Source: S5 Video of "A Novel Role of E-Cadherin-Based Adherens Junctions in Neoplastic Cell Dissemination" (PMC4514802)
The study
The authors seed transformed rat epithelial cells sparsely onto a confluent monolayer of normal rat epithelial cells in glass-bottom dishes, film how they behave, and test whether E-cadherin-based cell-cell adhesion matters for that behaviour.

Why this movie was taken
It is part of the basic description of one transformed line on the monolayer, with no further treatment. Green is EGFP, filling an IAR-6-1 cell (transformed with dimethylnitrosamine; expresses E-cadherin but not N-cadherin). Red is mKate2, expressed by the normal IAR-2 cells (from rat liver) that form the monolayer; its brightness varies from cell to cell. Neither colour marks junctions. Single panel, live confocal imaging: each frame is the bottom slice of a Z-stack, at the level of the glass substrate, so parts of cells lying higher are out of the plane. The clock printed at top right is in minutes, 0' to 535', about 5 min per frame over 108 frames. Time since seeding at 0' is not stated. No scale bar is visible in the frames supplied.

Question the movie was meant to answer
What does a transformed cell seeded on a normal monolayer do over several hours, as seen at substrate level, in shape, position and relation to the normal cells?

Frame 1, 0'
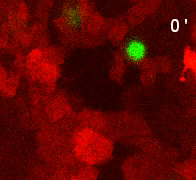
The normal IAR-2 cells form an epithelial sheet spread on the glass. In such sheets, E-cadherin on neighbouring cells binds across their borders and is tied to actin inside, which keeps the layer cohesive and normally hinders a foreign cell from passing through. The IAR-6-1 cell is transformed but still makes E-cadherin, though in dense cultures of this line the continuous adhesion belt is replaced by unstable, radial junctions (PMC2779654). The experiment asks whether it stays on top, inserts between IAR-2 cells or moves along underneath, and whether E-cadherin contacts help or hold it back.

At the start, the IAR-6-1 cell is rounded and unspread: its EGFP fills a compact disc, smaller than the broad, polygonal IAR-2 cells around it, with no visible lamella or protrusion. This fits a recently seeded cell with little adhesion, although a cell rounded for division would look similar. Inside the disc mKate2 is only about half that of the surrounding ring, so the underside probably already occupies this slice rather than only casting blur from above; adhesion to the glass is not shown. A second, faint and diffuse EGFP patch overlaps mKate2-positive cells and is probably another transformed cell lying mostly above this plane. The dark areas of the sheet may be IAR-2 cells expressing little mKate2 or true gaps; mKate2 alone cannot separate these.

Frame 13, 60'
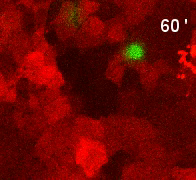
The IAR-6-1 cell is still rounded and has not gained a stable foothold on the glass: its lower part leaves the substrate plane and returns, while the cell stays over the same neighbours. Its EGFP is a strong disc until 10', only a diffuse haze at 20' to 30', a compact disc again from 40', and is already shrinking by 60'. mKate2 at that spot rises when EGFP fades and drops when it returns, so the underside displaces IAR-2 cytoplasm and the neighbours fill back in. The second EGFP patch and the monolayer do not follow this cycle, which argues against a focus shift as its cause. The cell may be probing between IAR-2 cells, or its convex belly may only press into them more and less deeply; one slice cannot tell. No lamella spreads and no daughters appear, so rounding for division becomes less likely.

The IAR-2 sheet is not static: the brightest cell narrows, and a thin dark cleft widens beside the second EGFP patch. Away from the transformed cell, a strongly mKate2-positive cell thins into branches, then beaded fragments, probably through retraction or degeneration.

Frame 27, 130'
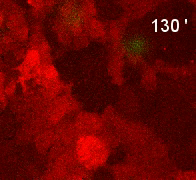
The IAR-6-1 cell still fails to hold a place at the substrate: it repeats its earlier cycle, with its lower part leaving the plane by 70', returning as a dense EGFP disc at 95' to 105', and fading to a haze again by 120'. The new contact is not in the old spot: the haze stretches sideways at 70' to 80' and the disc re-forms about half its own diameter away, so the cell shifts on the sheet between contacts. The disc widens between 95' and 105', as expected if a convex underside pushes further into the slice, and mKate2 again dips beneath it. It stays round, without a lamella, so this is transient bulging or probing among IAR-2 cells rather than spreading. The second EGFP patch fades gradually over this interval but does not follow the cycle, so focus drift is possible yet does not explain it. Over two hours without daughters, division is very unlikely.

Neighbouring IAR-2 cells rearrange, and one lengthens into a strip alongside the transformed cell; whether this is a response to it is unclear. Farther off, the beaded mKate2 fragments dwindle to a few specks, favouring degeneration over retraction, with the debris probably cleared or drifting out of plane.

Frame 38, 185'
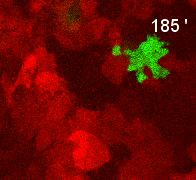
The IAR-6-1 cell now gets through the monolayer and spreads on the glass, in two steps. Its rounded underside returns as a compact EGFP disc at 145' to 150', puts out one protrusion at 160' and several by 165', all to one side. The disc then breaks up: at 170' to 180' only a dim, branching EGFP pattern remains at glass level, as if thin processes explore beneath a body lifted slightly out of the slice. Between 180' and 185' EGFP in the slice rises more than threefold, into a flat, lobed, sharply bordered area centred on that side, with a faint haze left at the entry site, probably the cell's upper part still following. mKate2 shows no matching jump, so focus alone is unlikely. Thin protrusions followed by bulk suggests active crawling, probably by actin polymerisation and integrin grip, though EGFP reports neither. In a side-view movie of another IAR-6-1 cell, a thin foot likewise passed through and spread while a tall body stayed above.

The lobes extend into the dim space between mKate2-positive IAR-2 cells, and the strip-like neighbour becomes shorter and broader. The cell may be pushing IAR-2 cells aside or wedging beneath them; one slice cannot tell. The isolated EGFP spot probably joins the cell above the plane. The second EGFP patch stays diffuse, so that cell has not broken through.

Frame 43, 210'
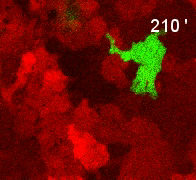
The IAR-6-1 cell has kept its foothold and is shifting from spreading in several directions to a more polarised, crawling shape. Unlike its earlier round contacts, its EGFP stays sharply bordered in the substrate slice throughout, and the haze at the entry site fades, so most of the cell's lower part has probably come down.

Its protrusions compete: one lobe is lost by 195', others on the far side peak around 195' to 200' and then withdraw, while a broad, fringed front advances from 200' to 210'. That pattern fits actin-driven protrusions whose adhesions survive only in some places. EGFP replaces most of a small mKate2 area ahead of this front, so the cell displaces an IAR-2 neighbour at glass level, by wedging beneath it or pushing it aside.

The isolated spot becomes visibly continuous with the cell by 195', confirming that it belonged to it. It then forms a thin process reaching between two IAR-2 cells, either exploratory or a tethered remnant. The second EGFP patch remains diffuse.

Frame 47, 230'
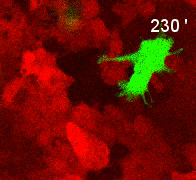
The IAR-6-1 cell stays on the glass but loses its brief polarity: it probes several sides at once, and its leading front stalls. By 220' the broad front has split into fingers. Their reach then hardly increases while the edge between them narrows, leaving thin strands by 230', probably retraction fibres held by surviving adhesions, though filopodia look similar. A fringe now forms on the front's other side, and a new lobe grows from the opposite end and merges into the body.

The side process branches by 220', drops the branch between two IAR-2 cells by 225' and becomes a thin straight strand by 230'. This branching favours exploration over a passive tether. Some fingers overlap mKate2, as expected if they slip beneath IAR-2 edges. The small mKate2 area beside the front re-emerges, so that displacement was partly reversible.

EGFP in the body intensifies, but mKate2 contrast also sharpens across the whole sheet and the second EGFP patch brightens slightly, so a change in focus or imaging probably accounts for part of it; more cell thickness filling the slice may account for the rest. The second EGFP patch remains diffuse.

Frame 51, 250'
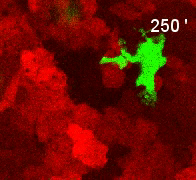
The IAR-6-1 cell keeps its hold on the glass and re-aims its protrusions, with little net travel. The old front withdraws in steps: it is notched by 235', narrows to a blunt lobe by 240' and is only a spur by 250'. Meanwhile one thin strand beside it broadens at its tip by 240', fills in by 245', and carries a new fringed front by 250'. I had called these strands probable retraction fibres; this one acted instead as a foothold for renewed advance, probably through surviving adhesions and new actin assembly.

The opposite end forks by 240', then thins to frayed remnants, and the fingers on its flank are lost. The side process thickens by 245' and sprouts lobes to both sides by 250', overlapping mKate2. Its tip barely moves, so it is probably anchored and probing along or beneath IAR-2 edges. The second EGFP patch remains diffuse.

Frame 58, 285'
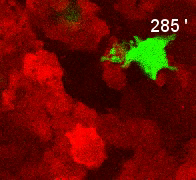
The IAR-6-1 cell abandons its newest front and gathers into a broader, more compact body, still on the glass with little net travel. That front keeps spreading to a flared foot at 260', but by 270' has collapsed into a tapered tail, which shortens steadily to a stub by 285'. This fits adhesions releasing while actomyosin contraction pulls the arm in, though neither is labelled. The small IAR-2 area beside the arm is largely uncovered again.

The side process sends a lobe along its IAR-2 neighbour by 260' and loses it by 270'. The body then widens into its base, while the outer part thins and looks broken by 285', either detaching or partly leaving the slice. Beside it, a faint fringe appears at 275' and overlaps mKate2 from 280', probably a thin lamella slipping beneath IAR-2 cells. Thin spikes probe the opposite side.

The brightest IAR-2 cell becomes rounder, far from this contact. The second EGFP patch remains diffuse.

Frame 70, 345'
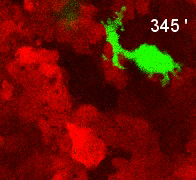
The IAR-6-1 cell stretches between two competing ends: a new arm works deep among the IAR-2 cells while the body is left behind on a narrow neck. The side process splits into three by 295', straddling a small mKate2-positive area. From 315' one branch broadens into a fringed front, and by 345' it is a long arm reaching between IAR-2 cells. The losing branches thin to strands, then withdraw to a short foot and a speck. The outer piece that looked broken at 285' first lengthened, so detachment then is unlikely.

At the opposite end a fringed lobe appears at 305', and short protrusions persist there at 345', while the body rounds into an oval. Adhesions at both ends probably resist contraction, thinning the neck without much net travel. Where the arm crosses mKate2, IAR-2 signal remains on both sides, so it slips beneath one cell or between two.

The second EGFP patch remains diffuse.

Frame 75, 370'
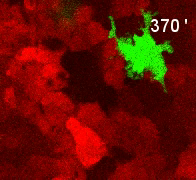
The IAR-6-1 cell gives up its long arm and ends the tug between two ends by spreading the body again at glass level. The arm thins into a narrow Y by 355', loses one branch by 360', and by 370' is a short strand that looks separate from the body, either severed or joined outside the slice. Its foot beside the small mKate2-positive area withdraws, leaving that IAR-2 signal largely exposed.

Meanwhile the body broadens into the neck, which has gone by 365', so the cell mass moves slightly toward its old arm. The arm probably served as an anchor, although renewed spreading alone could fill the neck. A flank spike lengthens by 355'; a broad lobe beside it at 360' probably merges with its base, giving a stout new process by 370'. The opposite foot shrinks to a thin, probably adhesive, retraction fibre while fringed lobes form on other sides. The cell remains multipolar.

The brightest IAR-2 cell tapers away from any contact, and the second EGFP patch stays diffuse.

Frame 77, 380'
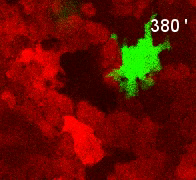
The IAR-6-1 cell now concentrates its probing on the side away from its old arm, begins to polarise again and starts to move: within these 10 minutes the body shifts that way by about a quarter of its width. A ragged fringe widens along that edge by 375', then resolves by 380' into three protrusions: one stout and two thinner or fainter. These are probably driven by local actin assembly. One faint lobe covers the small mKate2-positive area, and another reaches into the flanking IAR-2 cells. EGFP and mKate2 overlap in both, as expected if thin lamellae slip beneath IAR-2 edges.

Elsewhere the cell lets go. The old arm shortens from its tip to a speck, and a faint thread to the body at 375' makes severing at 370' less likely. The body corner nearest it pulls in, the opposite retraction fibre disappears by 380', and two remaining processes thin but still hold. Loss of adhesion under contraction would fit.

The brightest IAR-2 cell broadens at its narrow end; the second EGFP patch stays diffuse.

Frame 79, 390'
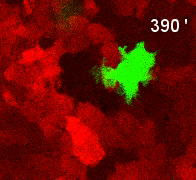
The IAR-6-1 cell keeps turning its renewed polarity into movement: its body shifts by a further third of its width toward the new protrusions while the opposite side lets go. The two processes trailing on that side shorten by 385' and are a blunt stub and a small point by 390', so lost adhesion and actomyosin contraction probably let the rear follow. The last speck of the old arm appears as the tip of a short process at 385', which then shortens and forks. It was therefore most likely still tethered, not severed.

Competition at the front has narrowed. The lobe on the small mKate2-positive area widens and by 390' sends a faint lamella into the dim space beyond, with EGFP and mKate2 still overlapping, as if it passes beneath that IAR-2 edge. The stout protrusion lengthens to a thin tip, then fills in at its base, while the third brightens and withdraws.

The second EGFP patch stays diffuse.

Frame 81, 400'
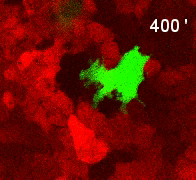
The IAR-6-1 cell holds its polarity and keeps advancing into the dim space. The faint lamella widens by 395', then reaches further and divides into fringed lobes by 400', while stronger EGFP fills the region behind it. More cell volume has probably flowed over new adhesions at glass level. As EGFP strengthens over the small mKate2-positive area, mKate2 there drops by more than a third, whereas the dim space keeps its mKate2 level under EGFP. That IAR-2 cell is therefore pushed aside or lifted out of the slice, not merely hidden, as thin underlapping gives way to bulk.

The front is not single: a short foot beside it at 395' becomes a second arm by 400'. The stout protrusion broadens, leaving a small foot and a thin thread at its edge. Between front and body, the cell wraps around the end of an IAR-2 neighbour with little overlap, so it skirts that cell here.

The rear follows: the forked process is absorbed and the trailing edge draws in. A rounded mKate2-positive area enlarges there, as an IAR-2 cell is uncovered or fills the vacated space. The second EGFP patch stays diffuse.

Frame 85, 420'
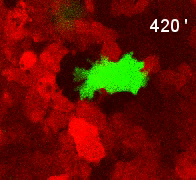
The IAR-6-1 cell consolidates its advance into the dim space, turning a split front into a broad, solid body while its rear mostly holds. EGFP fills the cleft between the two arms by 405', so the arms probably served as footholds for the cell mass. The faint outer lobes keep remodelling but gain little ground. By 420' the lower arm has become a dense foot against an IAR-2 cell, and the upper flank overlaps the end of the neighbour it had skirted, perhaps slipping beneath it.

The stout protrusion is lost by 410', leaving threads that probably are retraction fibres. That flank straightens, probably under contraction. At the rear, a short process overlaps the rounded mKate2-positive area at 415', then shrinks, so polarity remains incomplete.

A speck of mKate2 reappears at the straightened edge; if it belongs to the small IAR-2 area, that cell was displaced or lifted rather than destroyed. The brightest IAR-2 cell's tapered end broadens. The second EGFP patch stays diffuse.

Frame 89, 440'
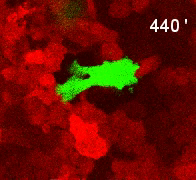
The IAR-6-1 cell extends its front across the dim space to the IAR-2 cells on the far side, while its rear follows only partly. A faint lamella appears beside the dense foot at 425', widens by 430', and by 440' is a strongly EGFP-filled arm. Thin actin-driven spreading followed by entry of cell volume fits this sequence. The tip barely overlaps mKate2, so contact or slight underlapping is possible, not clear penetration. The upper arm narrows, then flares sideways by 440'; a faint lamella bridges the arms, leaving a small gap.

The flank lobe overlapping the skirted neighbour shrinks to a spike and is gone by 440'. A rear process seen at 425' is lost, and the trailing edge draws in, probably through contraction; a detached-looking EGFP speck may be a remnant or a new foothold. As the rear retreats, the rounded IAR-2 area elongates toward it, either spreading into freed space or being pulled. The mKate2 speck fades from the slice.

The second EGFP patch stays diffuse.

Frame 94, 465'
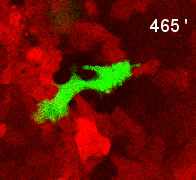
The IAR-6-1 cell now pushes its front past the space's edge and in among the IAR-2 cells, supporting penetration where contact alone was clear at 440'. A narrow finger extends at 450' with mKate2 on both sides, broadens by 455', and by 465' is a flared foot joined to the body by a solid arm. EGFP and mKate2 overlap at its outer edge, so it probably wedges beneath these cells, although the slice's thickness could mix neighbouring signals.

The competing upper arm loses its bridge to the winning one by 465' and thins to a strand. The body narrows as its rear draws in, probably because contraction drives volume forward. The detached speck has gone by 445'; a faint lamella spreads near its site at 450' and leaves a thin fibre at 455' to 460', which then shortens, so that fibre is probably a retraction fibre from the lamella. A thin strand still overlaps the elongated IAR-2 cell behind. The mKate2 speck reappears beside the body, so that IAR-2 material had been displaced or was out of plane.

The second EGFP patch stays diffuse.

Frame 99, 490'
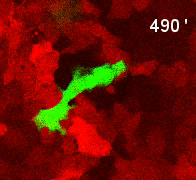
The IAR-6-1 cell is drawing itself in behind its new foothold, becoming a narrow-waisted shape as it passes between two IAR-2 cells. The foot hardly extends its outermost reach, but strong EGFP fills it by 490', as expected if more cell volume flows over new adhesions. Its overlap with mKate2 shrinks to the outer tip, and a short process forms toward the brightest IAR-2 cell, which has itself broadened on that side.

The waist narrows from 480' where IAR-2 cells flank it. They may squeeze it, or it may thin under tension between front and rear. An IAR-2 cell now occupies part of the foot's earlier flank, so the neighbours probably close in again as it passes.

Behind, the losing arm shortens and is gone by 480', and the body slims into a spindle. The strand on the elongated IAR-2 cell is lost by 480', and the mKate2 speck is uncovered, fitting contractile rear release. A faint lamella still probes the dim space. The second EGFP patch stays diffuse.

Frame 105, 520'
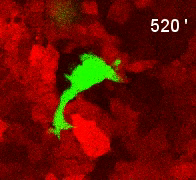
The IAR-6-1 cell gives up the front it had committed, so its passage between the IAR-2 cells at 490' was not completed: the foothold shrinks while the body spreads again behind it. The foot loses its outer flank from 495' and is narrow by 500'. Its process toward the brightest IAR-2 cell overlaps that cell's edge by 510', then thins to a spike by 520'. mKate2 occupies the vacated ground and lines both sides of the lengthening neck, so the neighbours close in as adhesions there probably fail.

Meanwhile the body rounds out from 505'. EGFP in the foot falls by about half while EGFP in the body rises by nearly a third, which suggests that cell volume flows back along the neck. The body's centre barely moves, so this is a front being withdrawn rather than a cell crawling back. A faint lamella enters the dim space at 510' and is strongly EGFP-filled by 520'. A new pointed process overlaps mKate2 at the former rear. Beside it, the old rear tip becomes knob-like at 500', looks separate by 515' and shrinks; it may be shed or, like earlier specks, tethered outside the slice.

The second EGFP patch stays diffuse.

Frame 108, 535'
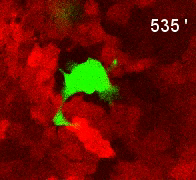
The IAR-6-1 cell completes the withdrawal of its front at glass level except for a tether: its volume gathers in the body while the old foothold stays anchored among the IAR-2 cells. The neck thins at 525' and is a thread by 530', with mKate2 close on both sides. The foot loses its outer tips, but its process toward the brightest IAR-2 cell persists and overlaps it by 535'. That neighbour narrows and its near end extends to the process, perhaps through adhesive pulling, though it may be moving independently.

The body broadens in place and drops its pointed rear process by 530'. A flank lobe at 525' spreads into a frayed lamella by 530', then becomes fainter, so the cell again probes a new side. A faint trail now runs from the rear speck toward the body, favouring a tether over shedding.

The movie therefore ends with a cell that entered the monolayer and crawls on the glass, repeatedly abandoning fronts; its body has nevertheless gone only one way since 370', away from its entry site. The second EGFP patch never broke through.

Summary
The IAR-6-1 cell must get past cohesive IAR-2 cells before it can grip the glass, presumably through integrin adhesions and actin-driven protrusions, although neither is labelled. From 0' to about 150' it stays rounded, and its underside repeatedly enters and leaves the substrate plane, displacing mKate2 each time, at slightly shifting spots. At 160' to 185' it enters: thin processes appear first, the signal dims, then EGFP at glass level rises more than threefold within 5 minutes. Until about 370' it remains multipolar: fronts and arms advance, compete and collapse (230', 370'), with little net travel. From 370' to 450' one side wins, the rear is drawn in, and the cell crawls across the dim space within the sheet. At 450' to 490' its front pushes between IAR-2 cells on the far side, but by 520' its volume returns to the body, which itself hardly moves. By 535' only a thread joins the body to its old foothold. The IAR-2 cells are pushed aside or lifted, re-emerge, and close in around the withdrawing neck, while the sheet remains largely in place.

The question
Largely answered for one cell. The rounded transformed cell reaches the substrate (160' to 185'), spreads, and then crawls among normal cells, ending about one and a half body widths from its entry site (compare 0', 230', 440' and 535'). Thin edges overlap mKate2, as in underlapping, whereas mKate2 drops under the thick body, as in displacement. A side-view movie of another IAR-6-1 cell in this study shows a foot spreading beneath IAR-2 cells while a tall body stays above; this single slice cannot show that here. In cultures of this line, protrusion continues at cell contacts and cells overlap (PMC2779654), which fits the restless fronts. The dim space loses no mKate2 when the cell enters, so it may be a gap or unlabelled cells, and crawling there is not proof of invasion beneath the sheet. The second EGFP patch stays diffuse. The movie does not test E-cadherin's role.

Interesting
1. Before entry, the underside reaches the plane at about 0' to 10', 40' to 60', 95' to 105' and 150'. mKate2 falls and recovers in step, so the contact with the sheet is real; whether it is probing of junctions, as uveal melanoma cells do on endothelium (PMC4266671), or passive indentation is open. Full Z-stacks with labelled E-cadherin would test it.

2. The cell withdraws its front from between IAR-2 cells (490' to 535') but keeps an anchored foot. Its bulky body or nucleus may fail to pass, or adhesion elsewhere may win. The withdrawal is clear, the cause a guess. Nuclear and paxillin labels, with myosin inhibition, could distinguish these.

3. The brightest IAR-2 cell extends toward the overlapping foot process by 535'. A shared E-cadherin contact might transmit pull, but this neighbour also changed shape without contact, so confidence is low. Labelled E-cadherin, laser cutting of the process and E-cadherin blockade would test it.

